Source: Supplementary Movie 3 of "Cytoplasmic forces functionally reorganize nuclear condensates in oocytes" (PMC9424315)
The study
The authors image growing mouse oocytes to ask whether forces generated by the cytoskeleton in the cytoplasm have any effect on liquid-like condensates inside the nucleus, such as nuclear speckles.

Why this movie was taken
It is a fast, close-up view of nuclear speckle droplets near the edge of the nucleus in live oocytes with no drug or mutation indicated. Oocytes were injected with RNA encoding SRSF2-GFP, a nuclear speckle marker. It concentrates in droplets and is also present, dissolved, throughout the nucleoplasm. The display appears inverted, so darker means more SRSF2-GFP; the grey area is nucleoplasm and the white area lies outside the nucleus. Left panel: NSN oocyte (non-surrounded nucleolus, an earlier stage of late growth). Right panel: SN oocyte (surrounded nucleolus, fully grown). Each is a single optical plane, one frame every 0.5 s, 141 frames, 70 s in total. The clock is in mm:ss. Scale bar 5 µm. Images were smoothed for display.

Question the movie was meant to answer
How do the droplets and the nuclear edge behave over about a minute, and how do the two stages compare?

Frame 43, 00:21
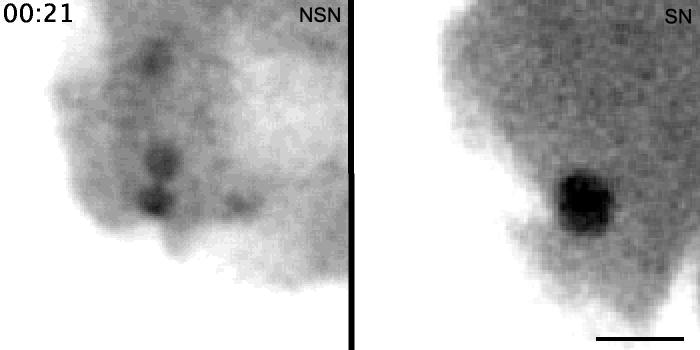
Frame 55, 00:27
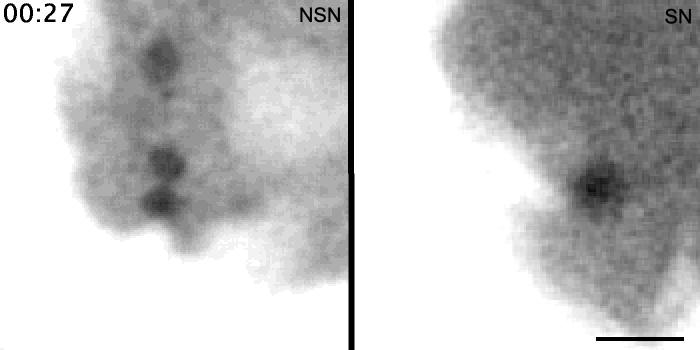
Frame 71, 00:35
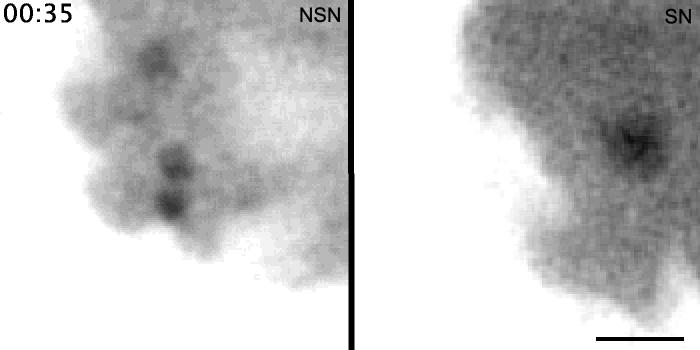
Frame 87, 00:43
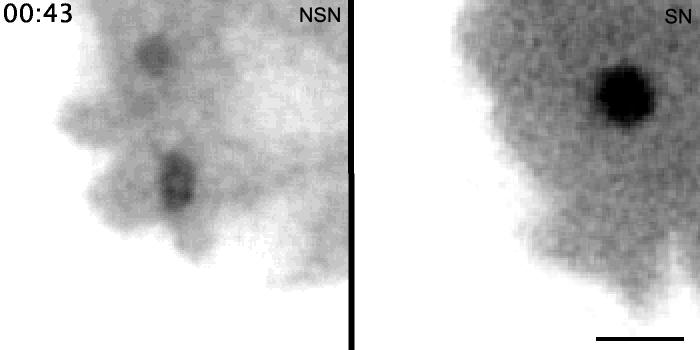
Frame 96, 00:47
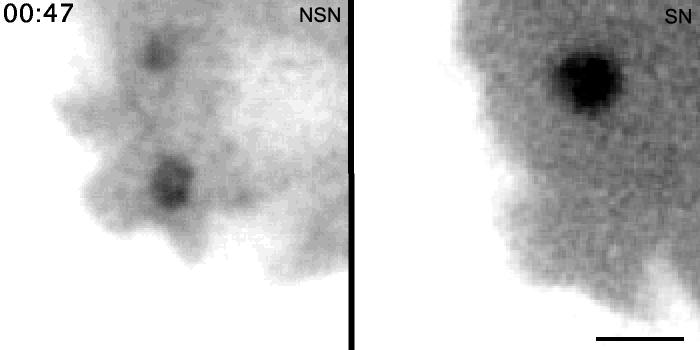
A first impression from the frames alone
Two droplets stay apposed for about 15 s before they bridge and coalesce. Seen: the pair is nearly touching by 00:21 and keeps separate outlines with a pale seam through about 00:35. A continuous bridge appears at 00:36-00:37 and a capsule by about 00:41. Known: simple liquid droplets coalesce once the film between them drains. Inference: the long wait suggests a barrier, such as slow drainage, intervening chromatin or an interfacial layer. The side dent deepens just before bridging, so an envelope push may have ended the wait. A depth offset between the two droplets is the main competing explanation.

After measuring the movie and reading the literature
Two nuclear droplets sit together before fusing
In the one fusion filmed in a growing mouse egg cell, two liquid droplets in the nucleus came side by side, stayed a near-constant distance apart for about 15 seconds and then fused within a few seconds, but a single blurred optical slice cannot show whether they were truly touching while they waited.

The decisive tests, three-dimensional gaps, a chromatin label and many encounters, cannot be run on these movies. What follows rests on one fusion (1 of 1 in the NSN panel), with no clean repeat in four other movies opened.

Seen. The nuclear edge advanced from below, its distance to the lower droplet falling from 2.5 to 1.4 µm by 21 s while that droplet moved about 1 µm towards its neighbour. The centre distance then held at 2.15±0.05 µm from 21.5 to 36 s. A bridge formed at 36-38 s and the merged body rounded partly over about 10 s. The first reader's timing is right and this is true coalescence.

The seam is ambiguous. Its apparent 0.3 µm gap is what model spheres 0-0.05 µm apart look like after matching blur, so contact is possible. It is not shown: parameters were chosen by hand, and the model seam is slightly high. Apparent radii were smaller during the wait than before, and depth-offset models fit nearly as well, so the plane may have missed the droplet centres. The merged radius does not settle this, because blur lowers fitted radii. A pause of about 5 s also occurred earlier at 2.8 µm, when the droplets were plainly apart, so a plateau alone does not prove a contact barrier.

The trigger is also open. Before bridging, the edge closed on the lower droplet by 0.6 µm from the lower left, and the left dent deepened; Fig. 2a marks an invagination at 35 and 38.5 s. This favours a push. Against it, the edge directly below barely moved, the droplets came no closer before bridging than at 22.5 or 31 s, and a similar edge position at 22.5 s produced no bridge. One event cannot give a chance rate.

Comparators are weak. The SN pair in Movie 2 appears side by side for about 5 s, but one droplet is probably out of plane. Movies 5 and 6 are too slow; Movie 4 was only sampled.

The paper shows this event in Fig. 2a and credits cytoplasmic forces, but its panels skip the approach and wait, and I found no waiting time in the passages read. It models chromatin as a kinetic barrier to fusion. Damped pair motion before nucleolar fusion and a chromatin barrier in simulation are published. What remains new is one unremarked 15 s plateau whose cause, barrier or depth offset, is untested.

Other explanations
1. Depth offset: separated in z until about 36 s. For: single z-plane; smaller apparent radii in the wait; bridging without in-plane approach; upper/lower contrast ratio 0.56-0.92 in the wait versus 1.25 at 8 s. Against: that ratio was already 0.76 at 0 s. Model offsets of 0.6-0.8 µm with a 0.1 µm gap fit nearly as well; a 0.3 µm gap fits worse, but larger radii were not tried. 0.4.
2. Fresh edge push as trigger. For, and understated in my first draft: from 30 to 34.5 s the edge closed on the lower droplet by 0.6 µm at 135 degrees (2.13 to 1.53) and 0.25 µm at 120 degrees (1.56 to 1.31); the left edge closed on the upper droplet from 4.6 to 3.75 µm between 30 and 37.5 s; Fig. 2a arrowheads mark an invagination at 35 and 38.5 s. Against: nearest approach at 90-105 degrees changed by only about 0.1 µm; a similar edge position at 22.5 s (1.76 at 135 degrees) brought no bridge; centre distance did not shrink first. One event gives no chance rate. 0.3, compatible with either reading of the gap.
3. A resolvable 0.3 µm film: not required. The tested coplanar models with gaps of 0.25-0.35 µm gave too-small radii and too-large apparent gaps. 0.1.
4. Display, bleaching or duplicated frames: do not explain plateau and fusion. 0.03.

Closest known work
Nearest opened: PMC6879204 (passages): human nucleoli move in a correlated way before coalescence, with radial velocity spread about three times smaller than non-fusing pairs, over 40 min. Same: damped relative motion before fusion. Differs: nucleoli, somatic cells, minutes.
PMC8613291 (passages opened): simulated chromatin network makes an entropic barrier of about 7 kBT to nucleolar merging. Same: barrier idea. Differs: simulation, nucleoli.
PMC12254321 (passages opened): chromatin heterogeneity affects coarsening of nuclear condensates; population exponents, no single-pair wait in the passages read.
Not opened, abstracts only: PMC11574006 (confined migration makes condensates including speckles coalesce); PMC11243323 (long coalescence times of interfacial liquids).
Source PMC9424315 (opened): the same event without the wait. Left as new: one roughly 15 s plateau before fusion of one oocyte speckle pair, cause unknown.

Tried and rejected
Apparent gap as proof of a real film: rejected, touching spheres give it after blur. Merged volume as independent proof of coplanar contact: withdrawn, true and blur-lowered radii had been compared. Shared drift as a sign of contact: rejected, correlation was higher before. Third droplet as motion control: fit too noisy. Closer projected approach before bridging: not seen. Movie 2 as waiting-time comparator: depth-confounded.

